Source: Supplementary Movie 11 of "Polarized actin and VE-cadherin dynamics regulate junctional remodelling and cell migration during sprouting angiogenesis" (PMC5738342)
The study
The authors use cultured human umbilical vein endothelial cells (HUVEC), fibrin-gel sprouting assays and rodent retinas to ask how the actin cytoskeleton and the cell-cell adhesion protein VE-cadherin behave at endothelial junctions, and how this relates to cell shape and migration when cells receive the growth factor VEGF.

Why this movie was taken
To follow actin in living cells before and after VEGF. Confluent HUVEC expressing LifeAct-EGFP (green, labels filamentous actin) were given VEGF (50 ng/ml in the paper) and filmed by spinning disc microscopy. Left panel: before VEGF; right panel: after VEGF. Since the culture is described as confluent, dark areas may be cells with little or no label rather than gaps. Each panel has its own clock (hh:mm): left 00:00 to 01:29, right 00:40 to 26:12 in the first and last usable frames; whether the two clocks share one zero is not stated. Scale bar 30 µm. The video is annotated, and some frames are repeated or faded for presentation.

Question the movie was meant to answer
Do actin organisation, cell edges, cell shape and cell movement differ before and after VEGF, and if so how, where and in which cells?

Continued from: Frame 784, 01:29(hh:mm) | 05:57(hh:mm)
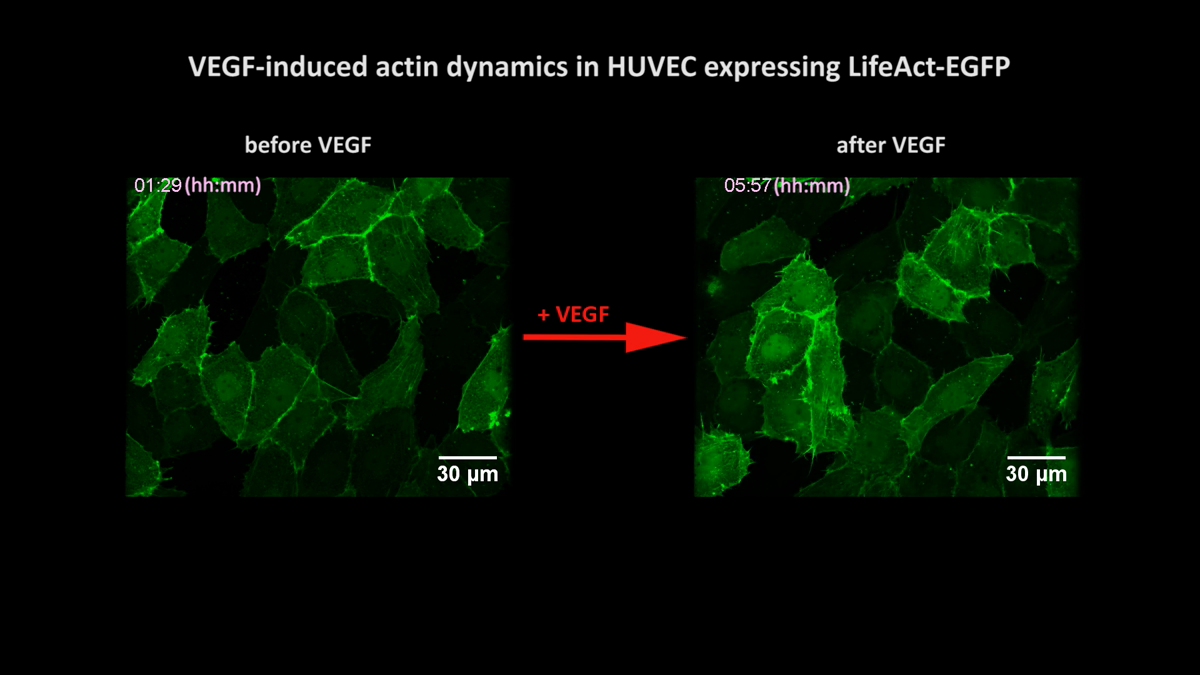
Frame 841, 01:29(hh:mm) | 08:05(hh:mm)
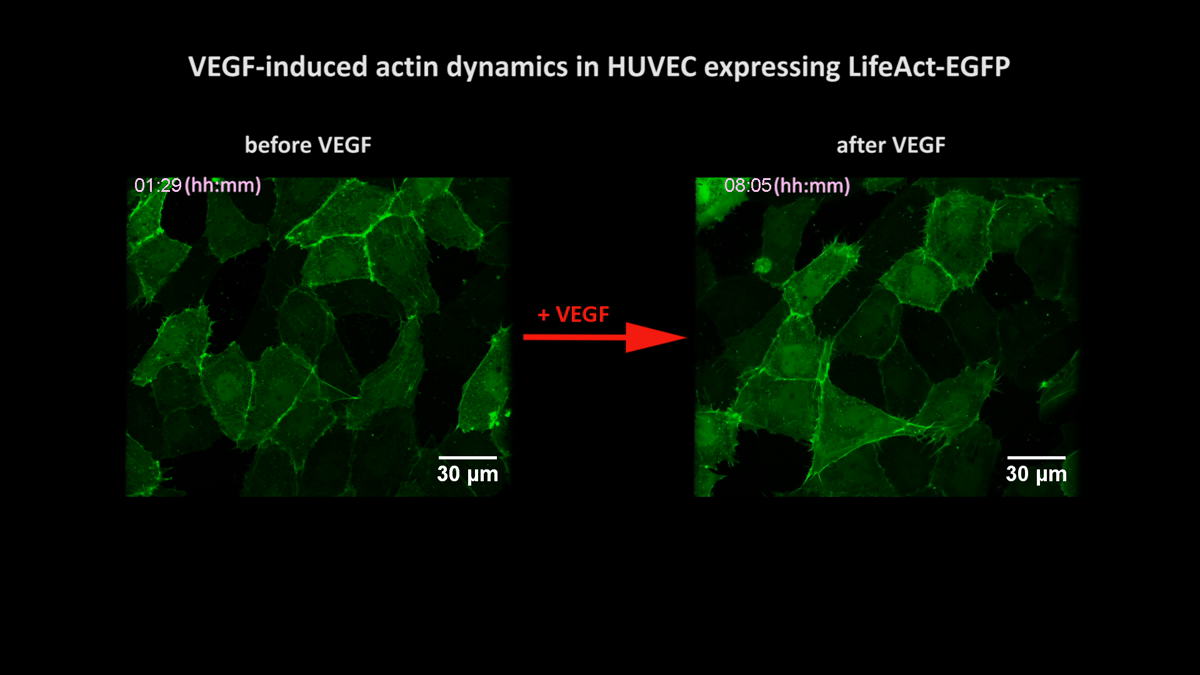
With VEGF, the migrating endothelial cell turns its front and links two groups. Its broad, actin-rich lower-right edge advances about 25 µm between 06:17 and 07:25, narrows to a point and meets the spindle-shaped cell. By 08:05 the migrating cell is triangular, with bright cables along inward-curving sides. This suggests Rac–Arp2/3 spreading followed by actomyosin tension between anchored corners; whether the new contact is an adherens junction or simple overlap cannot be told from LifeAct.

Behind it, the cell above the compact cell pulls away, its front turning spiky and bright. Their broad shared border shrinks after 06:37 to a small actin node by 07:45, but they remain attached. The compact cell's serrated lower border meanwhile becomes a straight line, and the cell below extends to the spiky corner cell. The upper pair keeps a bright shared border while losing much of its bundled actin, so junctional actin persists as cell shapes change independently.

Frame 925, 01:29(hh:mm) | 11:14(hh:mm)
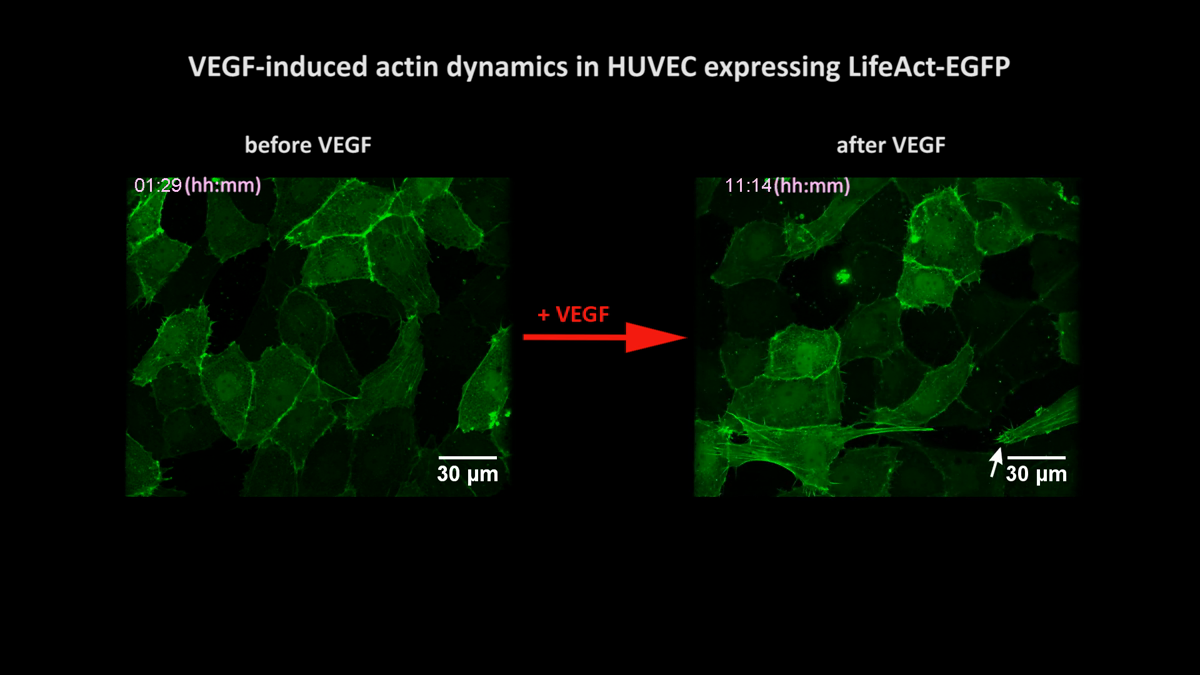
With VEGF, the migrating endothelial cell becomes strongly elongated while its neighbours exchange contacts. Between 08:05 and 09:40 it changes from a triangle into a band about 110–120 µm long, with actin bundles along its axis; a spiky extension from its rear meets the spiky corner cell, where bundles curve around a small gap by 11:14. Protrusion at both ends, followed by actomyosin tension between the anchored ends, probably draws it out. The compact cell narrows between its neighbours, then withdraws its lower tip and rounds up by 09:40, leaving the cell below with a broad border against the migrating cell.

From about 09:46 another cell enters, arrowed from 09:53, with a spiky front; it advances about 35 µm by 11:14 and tapers, showing aligned bundles: protrusion and elongation here accompany movement. The upper pair changes shape but keeps its shared actin border.

The cell that pulled away above the compact cell becomes rod-shaped by 08:46 and has collapsed into fragments by 08:52, leaving a small, persistent bright body. Detachment and death are likely; division is not supported.

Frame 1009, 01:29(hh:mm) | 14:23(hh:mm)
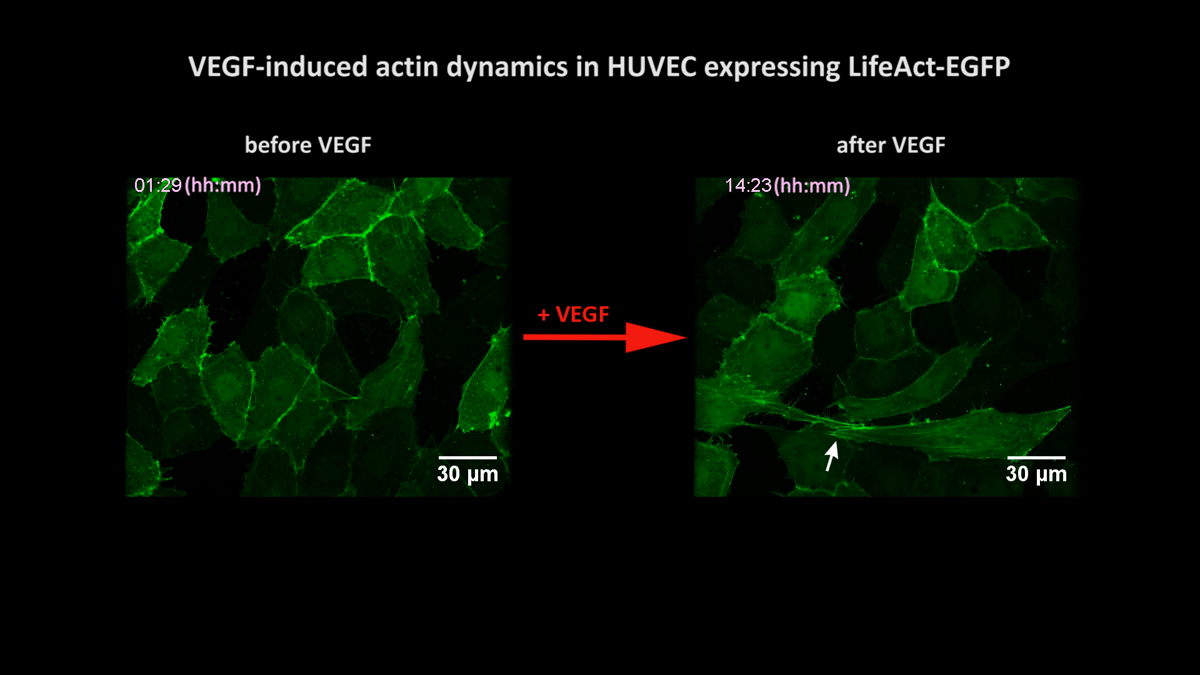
With VEGF, the arrowed endothelial cell migrates as a strongly elongated cell and joins the left group head-on. Its front advances about 70 µm between 11:14 and 13:22, changing from a spiky edge to a narrow, bright tip, then slows once it meets the first migrating cell's thin process. By 14:23 their bundled strands overlap, and the arrowed cell, now fully in view, spans about 120 µm with actin along its axis. Protrusion at the front and actomyosin tension along the body probably drive this; slowing on contact fits adhesion or contact inhibition, but LifeAct cannot show whether VE-cadherin junctions form.

The compact cell rounds up with a bright, spiky rim by 12:15, then pushes about 25 µm toward the upper-left elongated cell. The cell below lengthens behind it, and their actin border persists, so movement is coupled. The upper pair's border likewise rotates without breaking. Elongation thus accompanies migration in the arrowed cell, while the compact cell moves with little of it.

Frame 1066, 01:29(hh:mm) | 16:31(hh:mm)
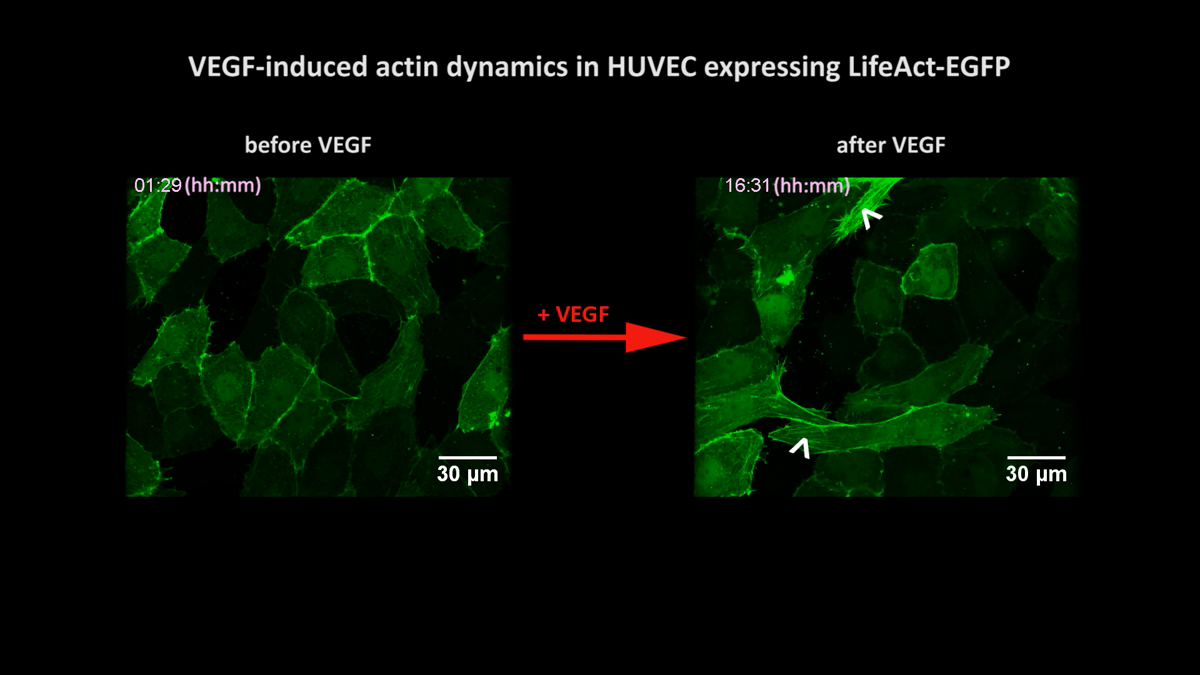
With VEGF, the arrowed endothelial cell keeps migrating after contact, so its slowing did not become lasting inhibition. Its narrow front slides along the first migrating cell's process, broadening by 15:51, and advances about 30 µm in all; its rear retracts about 40 µm. Length therefore stays near 115 µm, suggesting Rac–Arp2/3 protrusion is balanced by actomyosin retraction, while a bright actin edge along the neighbour suggests sliding on a remodelled contact.

From 15:51 a second migrating cell enters from the top. Densely bundled and ending in spikes, it advances about 25 µm in 40 minutes.

The upper group's persistent junction ends because one of its cells is lost. The cell between its two neighbours still has an intact outline and bright borders at 14:23, but within about 7 minutes it collapses into a bright spiky node, and by 14:43 only a blebbed clump remains, later a round body. Death or detachment is likely. The lower neighbour withdraws its tail and becomes compact. The other compact cell wedges up against the upper-left cell, narrows and gathers actin into a knot by 16:11; its border with the cell below becomes indistinct.

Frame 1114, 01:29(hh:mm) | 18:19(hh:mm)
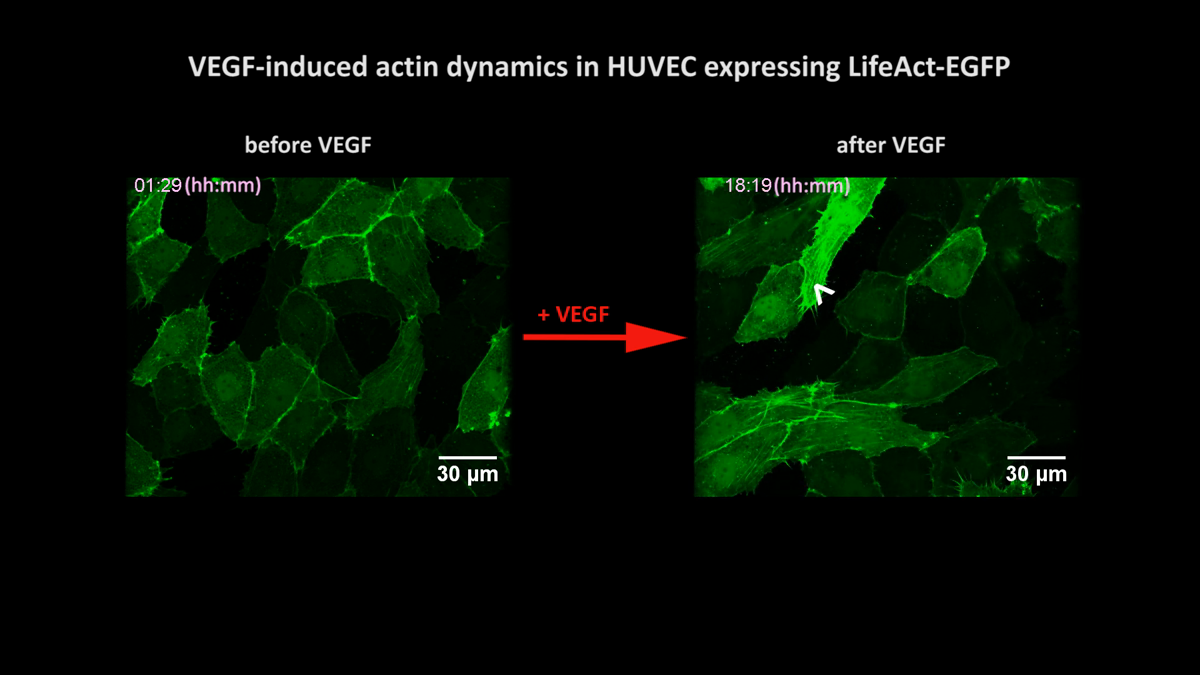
With VEGF, the second migrating endothelial cell combines advance, elongation and contact. Its densely bundled body moves in behind a spiky front that advances about 40 µm in under two hours. The front broadens as it reaches the compact cell around 17:05–17:25, then slides along that cell's side and narrows again. Contact therefore redirects this cell rather than stopping it, probably with protrusion shifting to the free edge while actomyosin tension keeps the bundles aligned.

The compact cell has changed partners: it parts from the spreading upper-left cell, its actin knot fades by 17:05, and its lower tip separates from the left group's spiky corner. That corner shrinks to a small tuft by 17:25, then withdraws.

The first arrowed cell pulls in its rear by about 25 µm and broadens against the left group. Their parallel cables become a crossing network, with a transient actin cluster near 17:59, suggesting overlap or contact rebuilding; LifeAct cannot show which. In the right-hand pair, the brighter cell tapers but keeps a narrow actin-rich contact with its neighbour.

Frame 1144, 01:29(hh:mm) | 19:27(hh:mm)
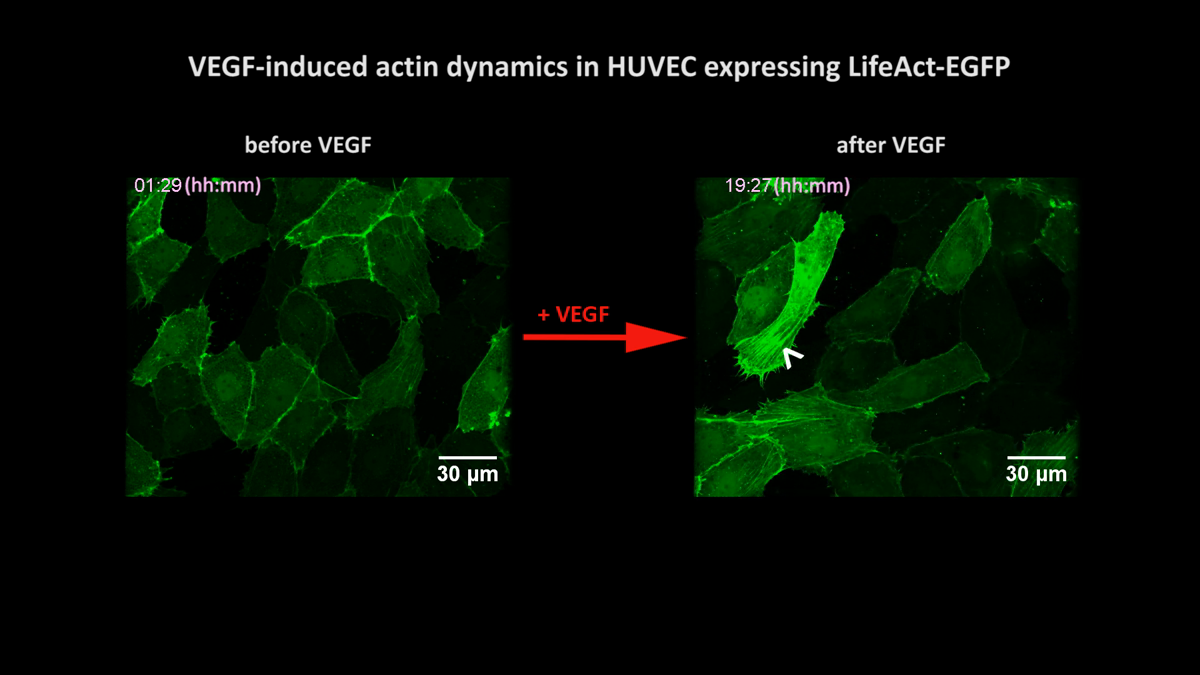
With VEGF, the second migrating endothelial cell moves as a whole, curving around the compact cell while staying closely apposed to it. Its front advances about 40 µm in 68 minutes. From 18:53 it spreads from a narrow spiky tip into a broad fan below that neighbour, with parallel bundles fanning into it. The blunt rear, now in view, follows by about 15 µm between 19:07 and 19:27, leaving the cell roughly 90 µm long. Rac–Arp2/3 protrusion at the free front and actomyosin retraction behind would explain this; the compact cell, meanwhile, barely travels.

The first arrowed cell pulls in its rear by another 30 µm or so, and its crossing cables largely reorganise. It is no longer a narrow band but a broad cell within the left group, whose spiky upper edge now lies close to the approaching front. Beyond the dim cells on its other side, a further bundled cell with a comb of spikes pushes into the field.

In the right-hand pair, actin gathers briefly at the contact near 18:33, then shrinks to small spots by 19:27, while the dimmer cell elongates. The pair is still linked by these spots, so a junction can narrow almost to a point under tension without clearly opening.

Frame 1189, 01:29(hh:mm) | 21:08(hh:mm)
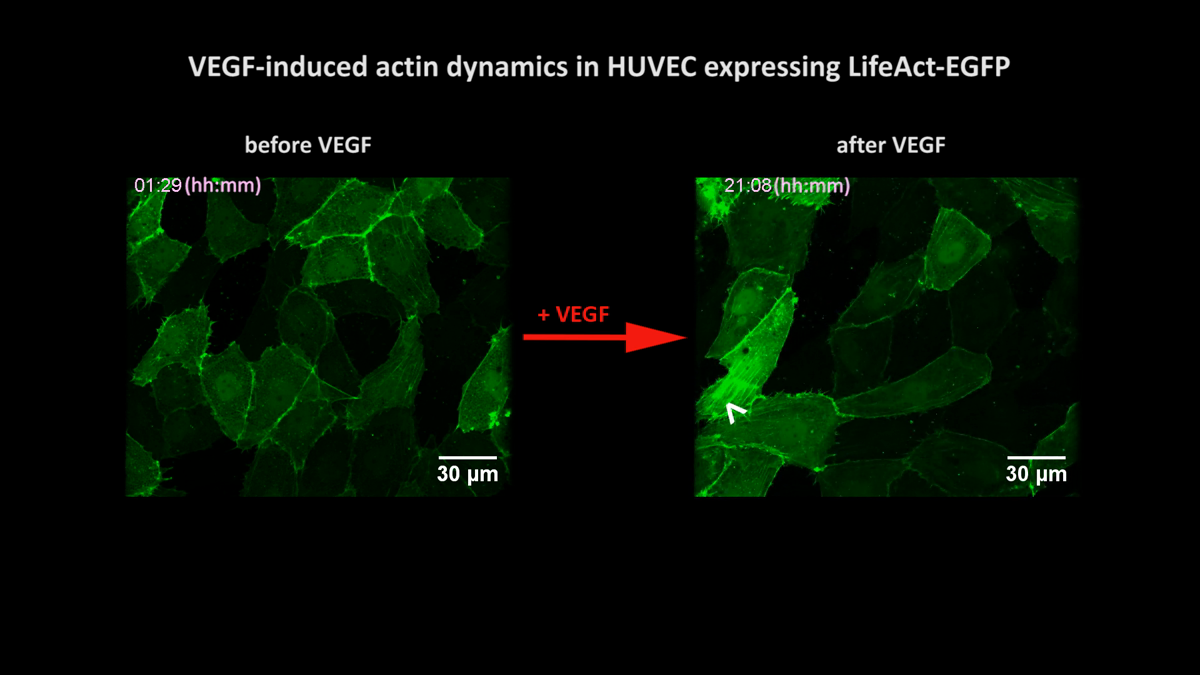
With VEGF, the second migrating endothelial cell moves from one partner's side to another cell's edge without letting go of the first. Its fan narrows to a point by 20:01, reaches the first arrowed cell, now the broad cell of the left group, around 20:21–20:34, then broadens along that contact. The front advances about 30 µm and the rear about 45 µm, so the cell shortens. This suggests that Rac–Arp2/3 protrusion becomes limited at contact while actomyosin retraction continues behind. A straight, bright actin line forms along the compact cell and persists, consistent with a tensed junction sliding or being rebuilt.

The first arrowed cell responds too: its thick parallel cables largely disappear by 20:48, spikes project from its upper edge, and actin ends up concentrated there. Force may thus shift from bundles to contacts. Behind the migrating cell, the upper-left cell spreads into the vacated area and meets the compact cell.

The right-hand pair keeps an actin-rich contact, clearer from 20:01 as the brighter cell shortens.

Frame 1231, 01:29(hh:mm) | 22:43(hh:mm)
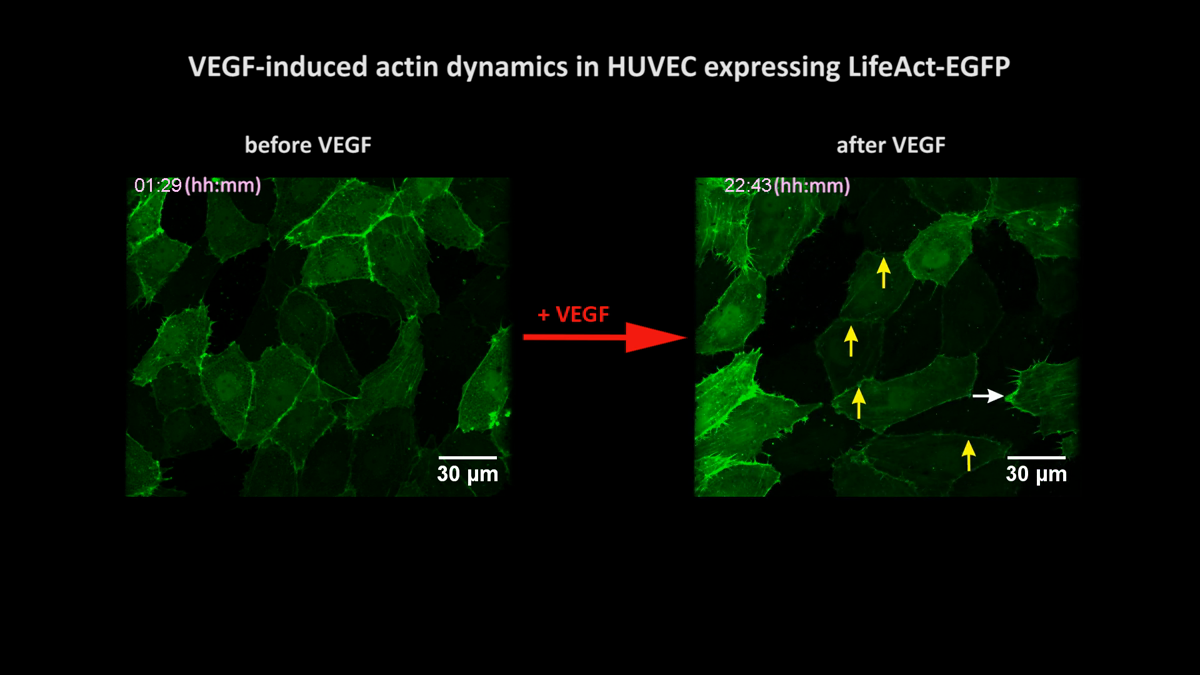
With VEGF, the second migrating endothelial cell releases the compact cell and gathers against the left group, so even a long, tensed-looking contact can be exchanged. Its rear slides about 35 µm along that neighbour by 22:29, their straight actin line shrinks to a corner, and a gap is open by 22:43. Actomyosin retraction probably drives this, leaving a jagged, actin-rich rim.

The left group loses a link too. The first arrowed cell tapers to a node on the dim, spindle-shaped neighbour by 21:42–22:09; this thins to an irregular strand by 22:29, then parts. Tension overcoming adhesion is plausible, though LifeAct cannot show VE-cadherin loss. The dim, yellow-arrowed cells reorganise less. The right-hand pair stays in contact, and its brighter cell gains a second partner around 22:29–22:36, when a bundled cell reaches it from the other side.

The cell later marked by the white arrow appears to be the bundled one that had lain along the field's edge, rather than a new arrival: from about 21:55 spikes sprout from its side, and by 22:43 that side has become a front about 15 µm farther toward the left group. This suggests that polarity was redirected; its length lies outside view, so elongation cannot yet be judged.

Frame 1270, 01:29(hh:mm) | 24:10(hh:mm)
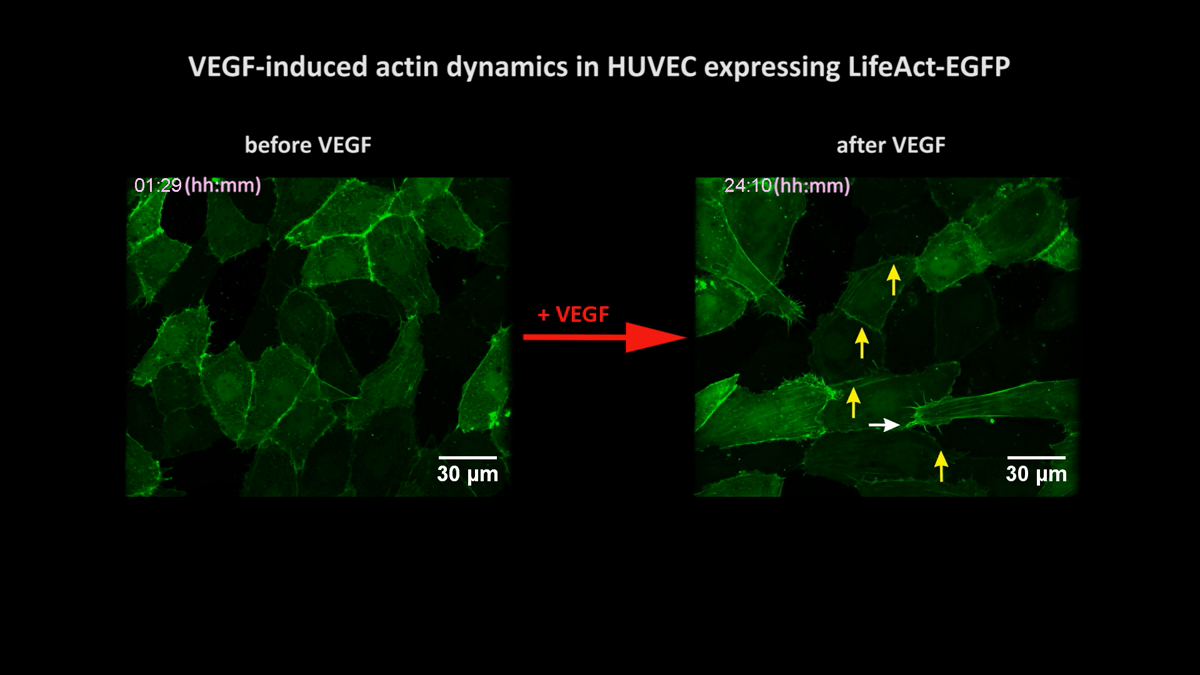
With VEGF, the newly arrowed endothelial cell now proves strongly elongated as well as migratory. It pushes about 50 µm between two dim, yellow-arrowed neighbours: its front fans into broad spikes by 23:10, narrows by 23:30, and the body becomes a bundled band at least 85 µm long, its rear still out of view. Protrusion at the tip and axial actomyosin tension would produce this, the neighbours perhaps confining it.

A bundled cell at the upper left likewise extends a narrow, spike-tipped process about 30 µm past the compact cell, so elongation is not confined to arrowed cells.

Contacts are gained too. The first arrowed cell blunts its torn tip, then advances again and by about 23:30 meets the spindle-shaped dim cell from which it had parted; the point of contact widens into a border where actin is concentrated by 24:10. The brighter cell of the right-hand pair likewise widens its new node with the bundled cell beyond it into a spiky, actin-rich border. Both suggest lamellipodial overlap and junction rebuilding, though VE-cadherin is unlabelled. The yellow-arrowed cells keep shared borders and travel little, so the migratory response is uneven.

